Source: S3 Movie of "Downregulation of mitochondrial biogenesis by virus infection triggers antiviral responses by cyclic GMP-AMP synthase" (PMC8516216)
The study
The authors infect cultured cells with measles virus, an RNA virus, and examine mitochondria and the innate antiviral responses of the host cell, including RNA and DNA sensing pathways.

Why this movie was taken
It follows mitochondria and infection together in living cells. Vero-hSLAM cells (Vero cells stably expressing the measles virus receptor SLAM) in a glass-bottom dish were infected with rMV-EGFP, a recombinant measles virus that makes infected cells produce EGFP (green). Mitochondria are stained with MitoTracker Orange (red). The single panel merges both channels; the caption refers to syncytia, which are multinucleated cells. Laser confocal microscopy, 37°C, 5% CO2, one image every 6 min. The timing is unsure: the caption says staining at 10 h post-infection but imaging from 8 h for 13 h; the Methods say imaging from 11 h for 20 h. No clock or scale bar is visible in the frames supplied.

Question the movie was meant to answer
Do the shape and arrangement of mitochondria change over time in infected cells, and how do they compare with those in cells without EGFP?

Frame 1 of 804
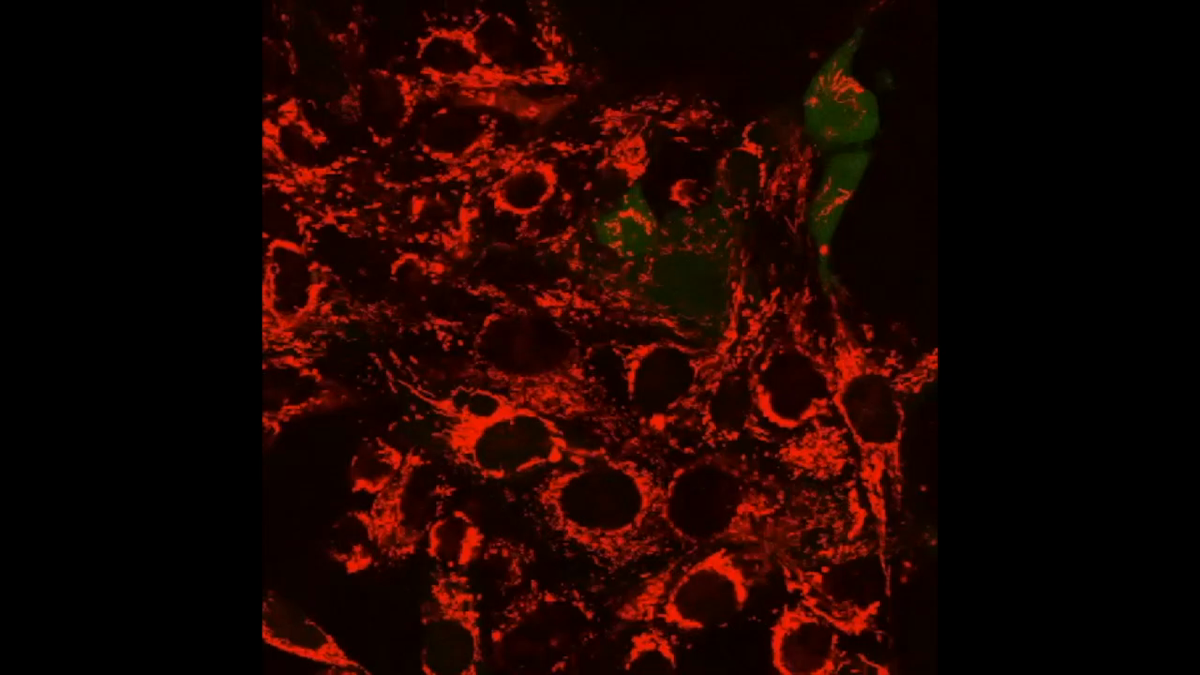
Measles virus has only begun to express its genes visibly in this Vero-hSLAM layer: a handful of cells make detectable EGFP, while most show little or none. The virus enters through SLAM, and its polymerase transcribes the RNA genome in the cytoplasm, so EGFP reports viral gene expression; an EGFP-negative cell may still be uninfected or too early to detect. Infected cells are known to display viral H and F proteins, which fuse them with SLAM-bearing neighbours into syncytia. MitoTracker Orange enters mitochondria according to their membrane potential, so it shows both their arrangement and, less strictly, their energized state. Mitochondria also carry MAVS, which relays RNA sensing, and hold DNA that can trigger DNA sensors if released, though Vero cells cannot make type I interferon.

At this point, EGFP-negative cells pack threads and short rods around unstained nuclei, with some strands reaching into the periphery. The two brightest EGFP cells, at the free edge, still hold distinct filaments, so viral expression has not yet abolished mitochondrial labelling or the elongated form. They remain separated by a dark gap. A fainter, broader EGFP region within the layer could be early expression or EGFP diluted by fusion; one frame cannot decide.

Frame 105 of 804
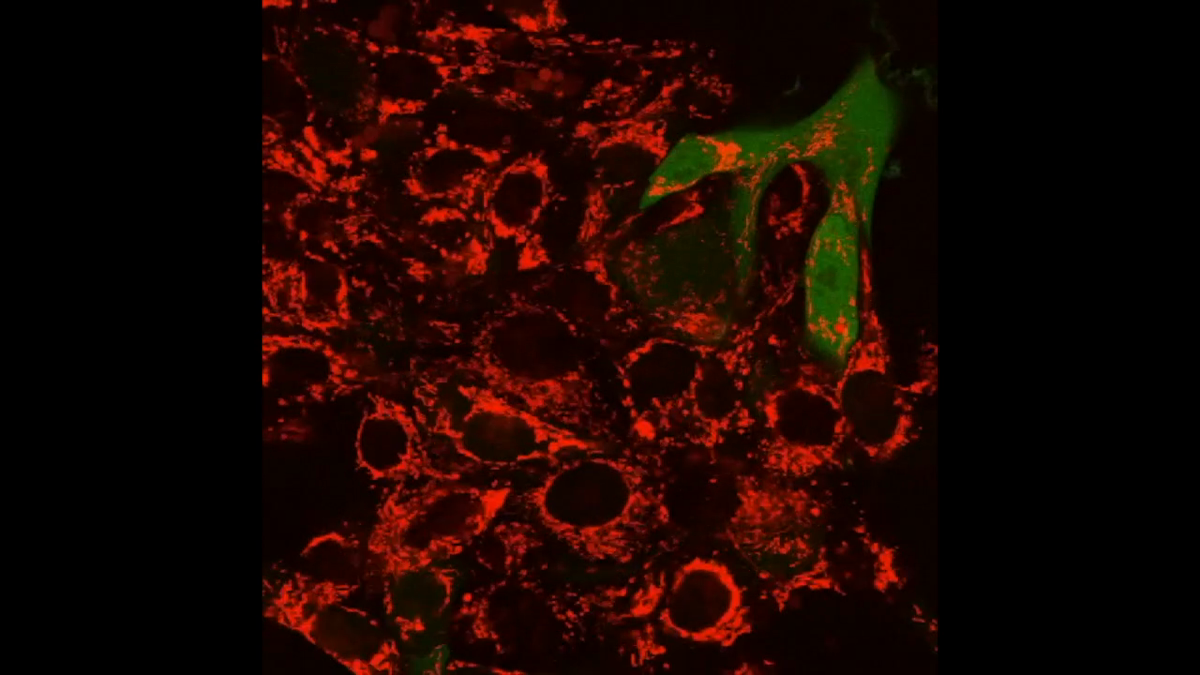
Measles virus has begun to fuse cells at the free edge. The upper of the two bright edge cells loses about a third of its EGFP between two images, 6 min apart, just as the faint cell inward of it brightens to nearly the same level. The two become one arch-shaped body with a nucleus in each limb. Known H binding to SLAM followed by F-driven membrane fusion best explains this coupled loss and gain, because new expression would not dim the donor. The arch regains the donor's starting EGFP within about 40 min, so viral expression is still building.

The lower edge cell closes the dark gap to the arch but keeps a border, loses no EGFP and becomes clearly brighter, so it is still separate. A spindle-shaped EGFP cell brightens, elongates and meets the arch late; their levels are so alike that touching and fusion cannot be told apart. The large dim cell stays at one low level, which makes weak expression likelier than dilution there, and an enclosed cell remains EGFP-negative despite contact.

Mitochondria in the arch keep their label and gather as threads and clumps along the bridge, probably carried as the cytoplasm reorganizes. EGFP-negative cells mostly keep perinuclear networks, but one near the free edge withdraws its long mitochondria-filled process, so remodelling is not unique to EGFP-positive cells.

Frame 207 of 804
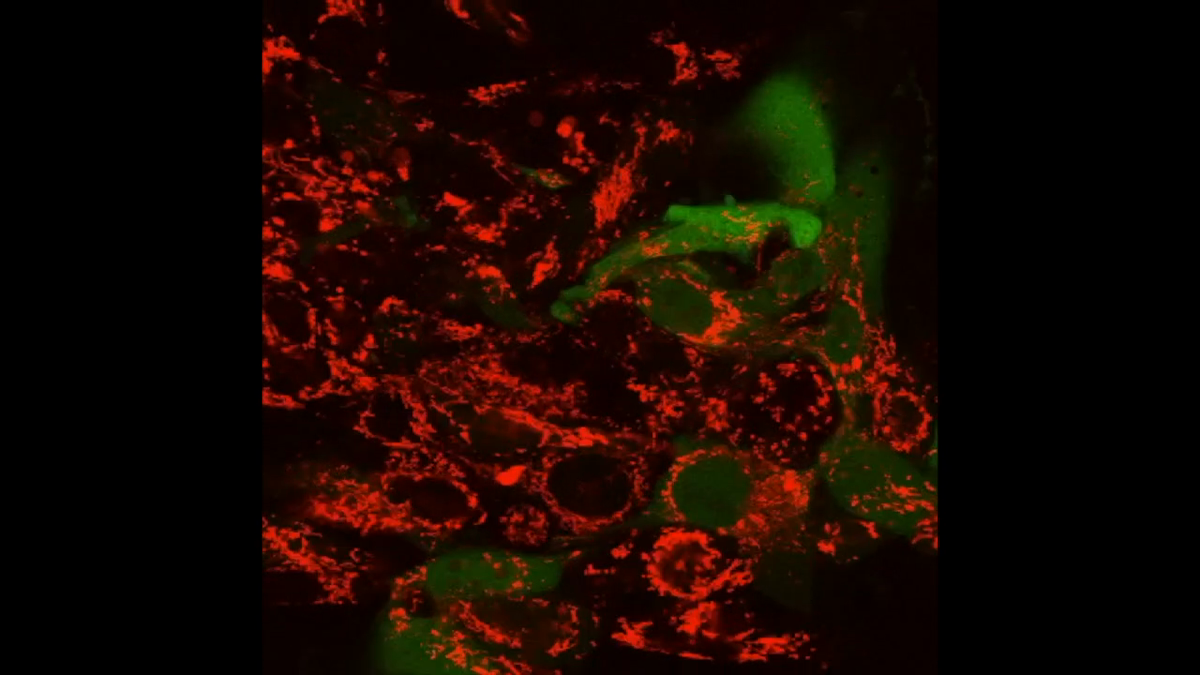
Measles fusion is now clearly spreading cytoplasm through the edge cells. The lower of the original bright edge cells, now spindle-shaped, first sends a fine process past an EGFP-negative cell to neighbours deeper in the layer. It then loses about 70% of its EGFP in roughly 20 min, while two of those neighbours, and soon the formerly enclosed cell, fill from nothing, nuclei included, and settle near the donor's level. Such coupled loss and gain fits pores opened by viral H and F, letting EGFP equalize; new expression would not dim the donor. The large dim cell also edges up to this level, so it probably shares the pool.

The other bright group remains above the pool. A flat EGFP-negative cell against its elongated member fills within about 12 min, and the upper body dims by about a fifth as a cell beside it lights up, so fusion is likely there too, although overlap could mimic it. The group then pulls into a rounded, out-of-focus body and an elongated one, so the contact between those two may not have been open cytoplasm.

The newly EGFP-filled cells keep labelled mitochondrial threads around nuclei and along the bridge, so fusion has not collapsed labelling. Fragment-like clumps instead scatter through a surrounded EGFP-negative cell as its nuclear outline becomes small and indistinct, possibly from division, stress or a focal shift.

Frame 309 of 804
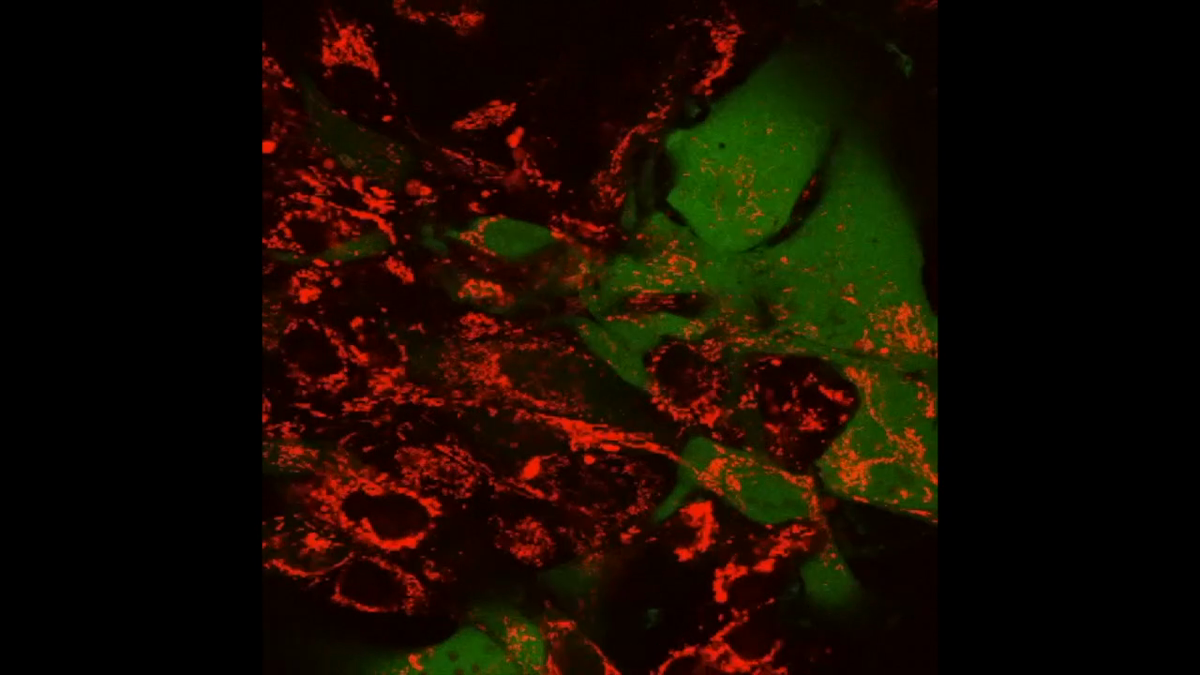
Measles syncytium formation continues, and the pool recruits cells on two sides. The long strip of EGFP-filled cytoplasm along the elongated bright cell loses nearly half its EGFP within 12 min as an EGFP-negative neighbour fills to match it, and both then blend with the dim pool: coupled loss and gain that fits an H/F-driven pore. Cells at the pool's outer margin also fill and probably join it.

The still-bright core of the elongated cell draws up against the rounded body, and the pair becomes a single compact mass without a visible boundary, which fits fusion. This mass brightens as it compacts, separated from the pool in places by a dark cleft, then late in the interval spreads and loses about a third of its EGFP signal. The pool has climbed slowly throughout and barely rises during that fall, so thinning or a focal change explains the dimming better than a new pore between them.

Mitochondria in the pool keep their label and disperse as sparse threads, with denser networks near the lower margin, probably redistributed by the enlarged cytoskeleton. The enclosed clumpy cell stays EGFP-negative with a nucleus-like void and forms no daughters, so division now looks less likely than stress or a focal shift.

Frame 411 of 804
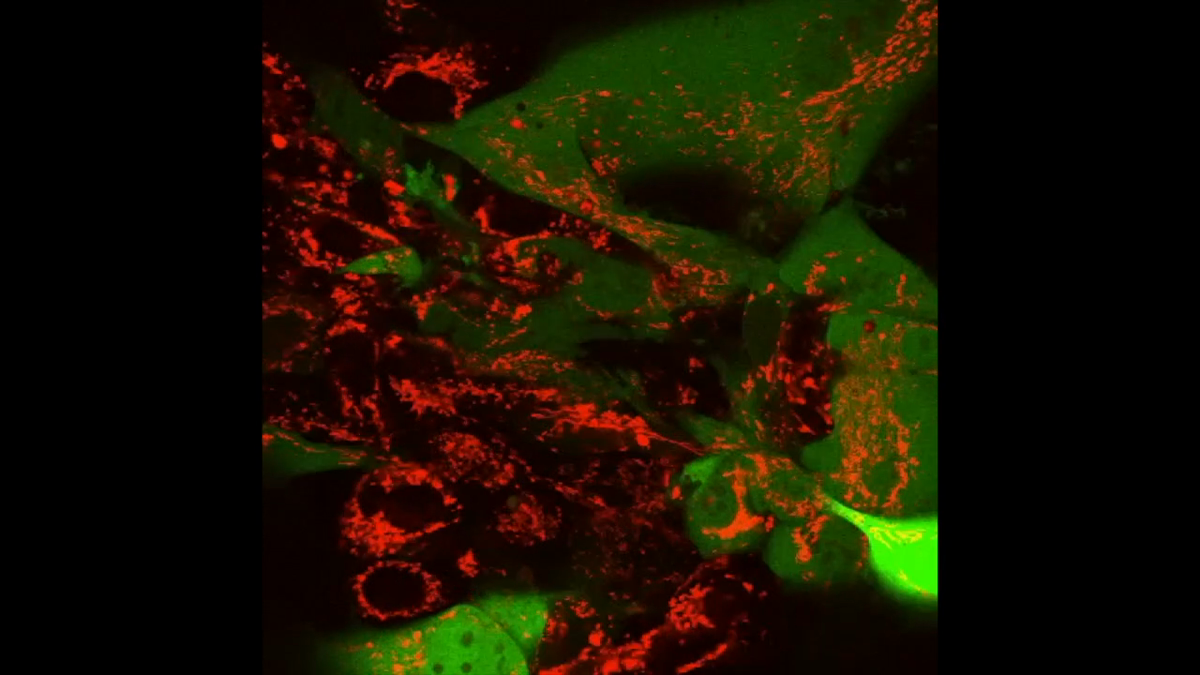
The measles syncytium keeps recruiting neighbours, and its outer part spreads into a broad sheet. Within about 15 min the rounded edge body flattens outward: the EGFP-filled area around it grows by some 40% and dims, while its summed EGFP rises little. The same EGFP is thus mostly spread through more cytoplasm, by flattening or perhaps by opening into a thin cell beyond the field. An EGFP-negative cell on the sheet's inner side then fills over about 35 min to the sheet's level, and the sheet meets an EGFP-filled arm of the layer around a cell-free gap. The sheet's narrow contact with the pool keeps a visible boundary.

Two EGFP-negative cells at the pool's lower margin gradually take on EGFP, nuclei included. Fusion is likeliest, though their own early viral expression is possible; one keeps its dense mitochondrial crescent beside the nucleus.

Mitochondria stay labelled and filamentous: they align in long bundles in the stretched sheet, probably along cytoskeletal tracks, and gather densely around nuclei in the pool. A much brighter EGFP cell then enters late, touching the group by a tapered tail. Its undiluted EGFP argues against open continuity. The enclosed clumpy cell remains EGFP-negative but is squeezed narrower, so prolonged contact still has not produced detectable fusion.

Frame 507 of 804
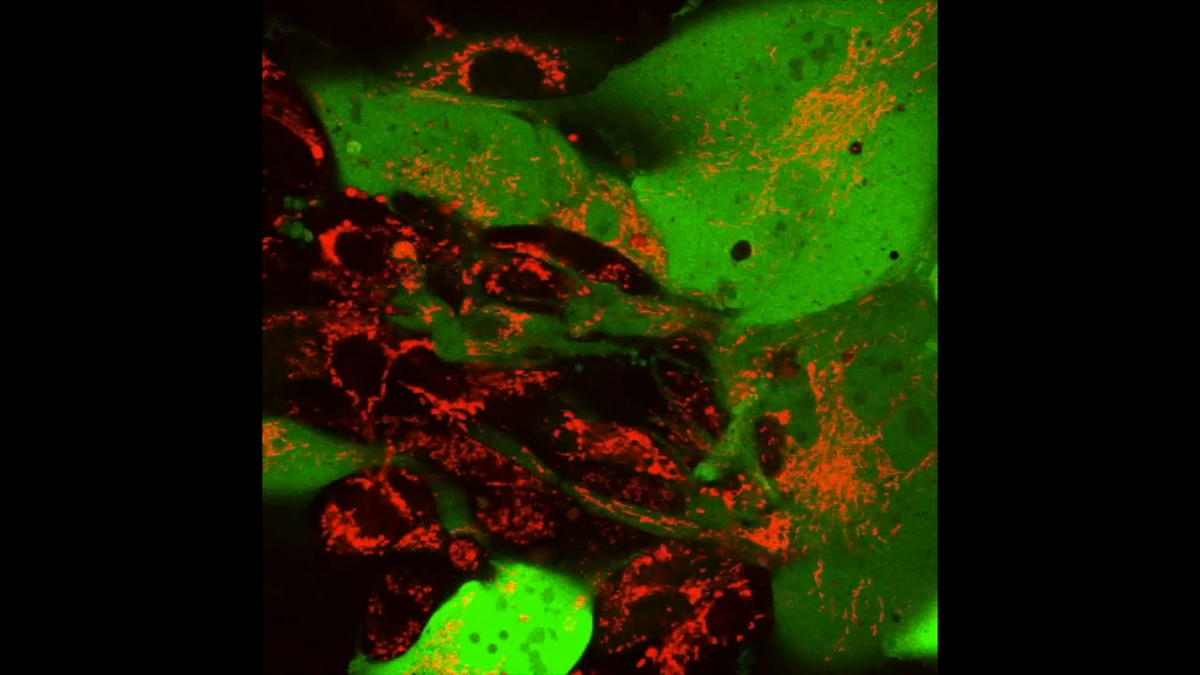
Measles virus is still building syncytia, but now as several separate compartments. A strongly EGFP-positive cell rises beside the sheet's inner arm and spreads, then loses about a quarter of its EGFP in 12 min as the fainter cell at its outer end more than doubles to match: the coupled loss and gain expected of an H/F fusion pore. The pool also recruits inward. A slim cell beside it fills within about 12 min, and the enclosed clumpy cell then takes on EGFP gradually until its outline blends with the pool, through a small pore or because the pool spreads over it in this plane. Small EGFP-poor profiles with mitochondria reappear there late, so part of it may persist.

The broad sheet closes the cell-free gap, stays at one EGFP level, then brightens abruptly late on. It overtakes the inner body, which therefore cannot be the main source; fusion with a bright cell outside the field is likelier, though thickening could add. The pool does not rise with it, so sheet and pool are still separate.

The pool flattens its rounded lower lobes and gathers mitochondria into a radiating, entangled focus, probably on microtubules from clustered organizing centres. The sheet's network condenses into a similar focus yet keeps its filaments. The bright tailed cell withdraws, leaving a bright remnant in the pool. One lower EGFP-negative cell's perinuclear ring breaks into sparse pieces, through stress or a focal shift.

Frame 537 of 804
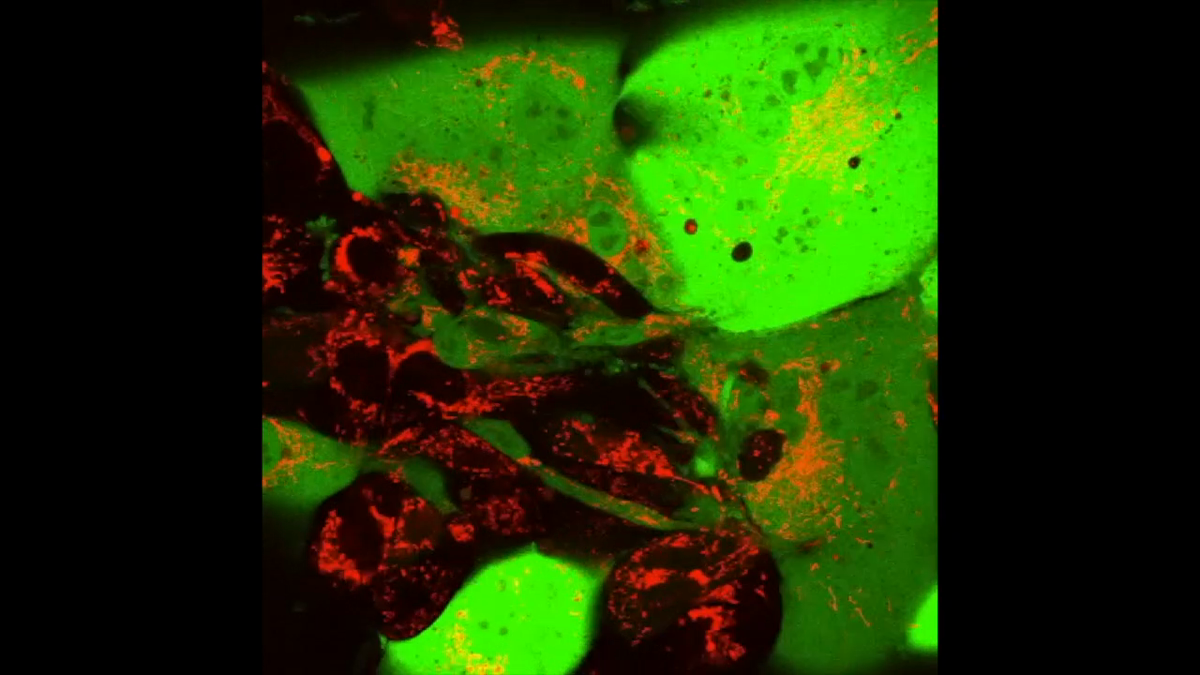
Measles fusion recruits another neighbour. The EGFP-negative cell above the inner body fills within about 12 min, nucleus included, while the inner body dips slightly, and the border between them then disappears as both settle at one level and rise together. Slow viral expression would not match EGFP so fast, dim the donor or erase a boundary, so an H/F-driven pore is the best explanation. The recruit's mitochondria stay labelled and keep their arc around the nucleus.

The sheet continues the rise that began abruptly just before: its EGFP doubles in half an hour, then slows near saturation. A steep climb after a long flat level fits EGFP entering from a brighter cell outside the field better than steady synthesis, though thickening may add, because its convex edges and the cleft opening against the pool suggest contraction. The pool begins a slower rise, from expression or a narrow connection. In the sheet, mitochondria concentrate into a compact meshwork; outlying threads persist, but bright EGFP hides many of them in the merged image.

Below, an EGFP-negative cell rounds up yet keeps coarse labelled mitochondria, beside a very bright cell that shows no dilution: contact still does not guarantee fusion.

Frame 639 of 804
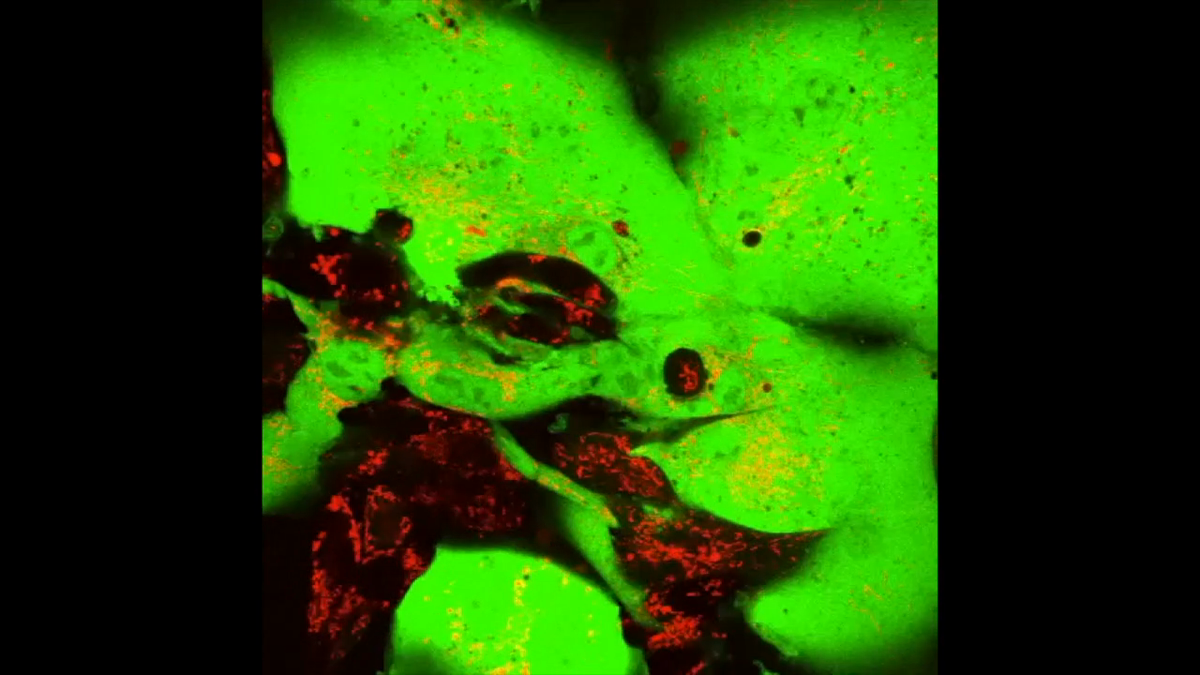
The separate measles syncytia now probably merge into one cytoplasm. The inner body and pool first brighten gradually. The bright sheet then loses about a tenth of its EGFP over half an hour while both others keep rising, until all three lie within a few percent of each other about 10 h into the recording, and the sheet's border with the inner body fades. This convergence fits H/F-driven pores, although the sheet is near saturation, so its loss may be larger than it looks, and a cleft still divides part of sheet and pool. The later brightening of all three points to continued viral expression, or thickening.

Two EGFP-negative cells deeper in the layer fill one after the other, nuclei included. The first starts as the sheet begins to dim; the second follows about 45 min later and fills faster. They form a bridge of cytoplasm to the pool, and their mitochondria stay labelled near the nuclei.

Mitochondria in the merging bodies do not all loosen, although bright EGFP makes them look sparse in the merged image. MitoTracker alone shows a dense entangled focus persisting in the inner body and pool, while only the sheet's focus spreads into looser threads, so fragmentation is not needed to explain it.

The rounded EGFP-negative cell flattens again as its coarse mitochondria become finer, so its rounding was not terminal. The very bright neighbour still shows no dilution.

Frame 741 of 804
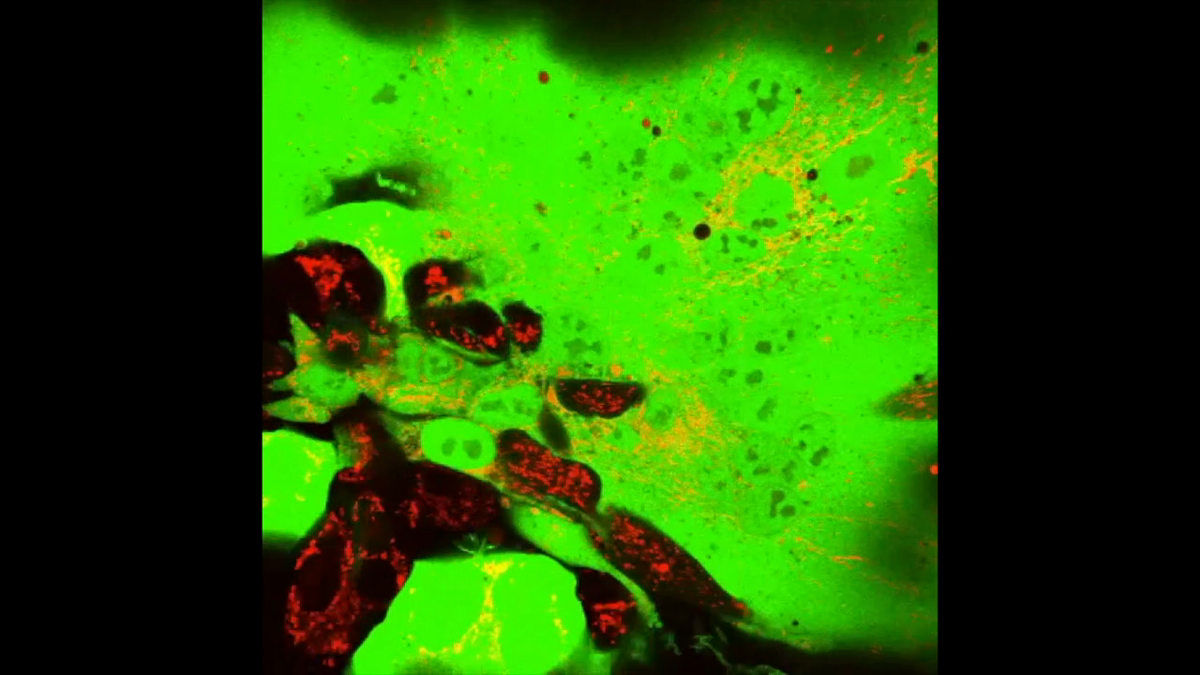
The measles syncytia now behave as one giant cell. The gap between inner body and sheet closes by mid-interval, and the cleft against the pool then shrinks away. Nuclei, marked by EGFP-poor nucleoli, spread through a field without visible internal borders. This strengthens the case for H/F-driven merger, though near-saturated EGFP could hide a thin boundary.

Fusion also reaches a slender EGFP-negative cell beneath the bridge. Its nucleus, already ringed by mitochondria, fills more than tenfold within about 18 min as EGFP appears along the whole cell, and its mitochondria stay alongside. That speed fits an H/F pore rather than gradual viral expression; the donor cannot be identified, and the nucleus ends brighter than its thin cytoplasm. Deeper in the layer another compartment rounds up and becomes very bright within minutes, through fusion beyond the field or thickening.

Mitochondria reorganize regionally: the inner body's focus disperses, while the sheet's threads expand into a dense branching network around a cluster of at least three nuclei. Mixing cytoplasm and microtubule transport probably drive this; the label and filaments persist.

A group of EGFP-negative cells wedged between the inner body and the bridge separates into rounded profiles, through fragmentation or the syncytium folding around it. Other EGFP-negative cells keep short, labelled mitochondria, so even surrounded cells still resist fusion.

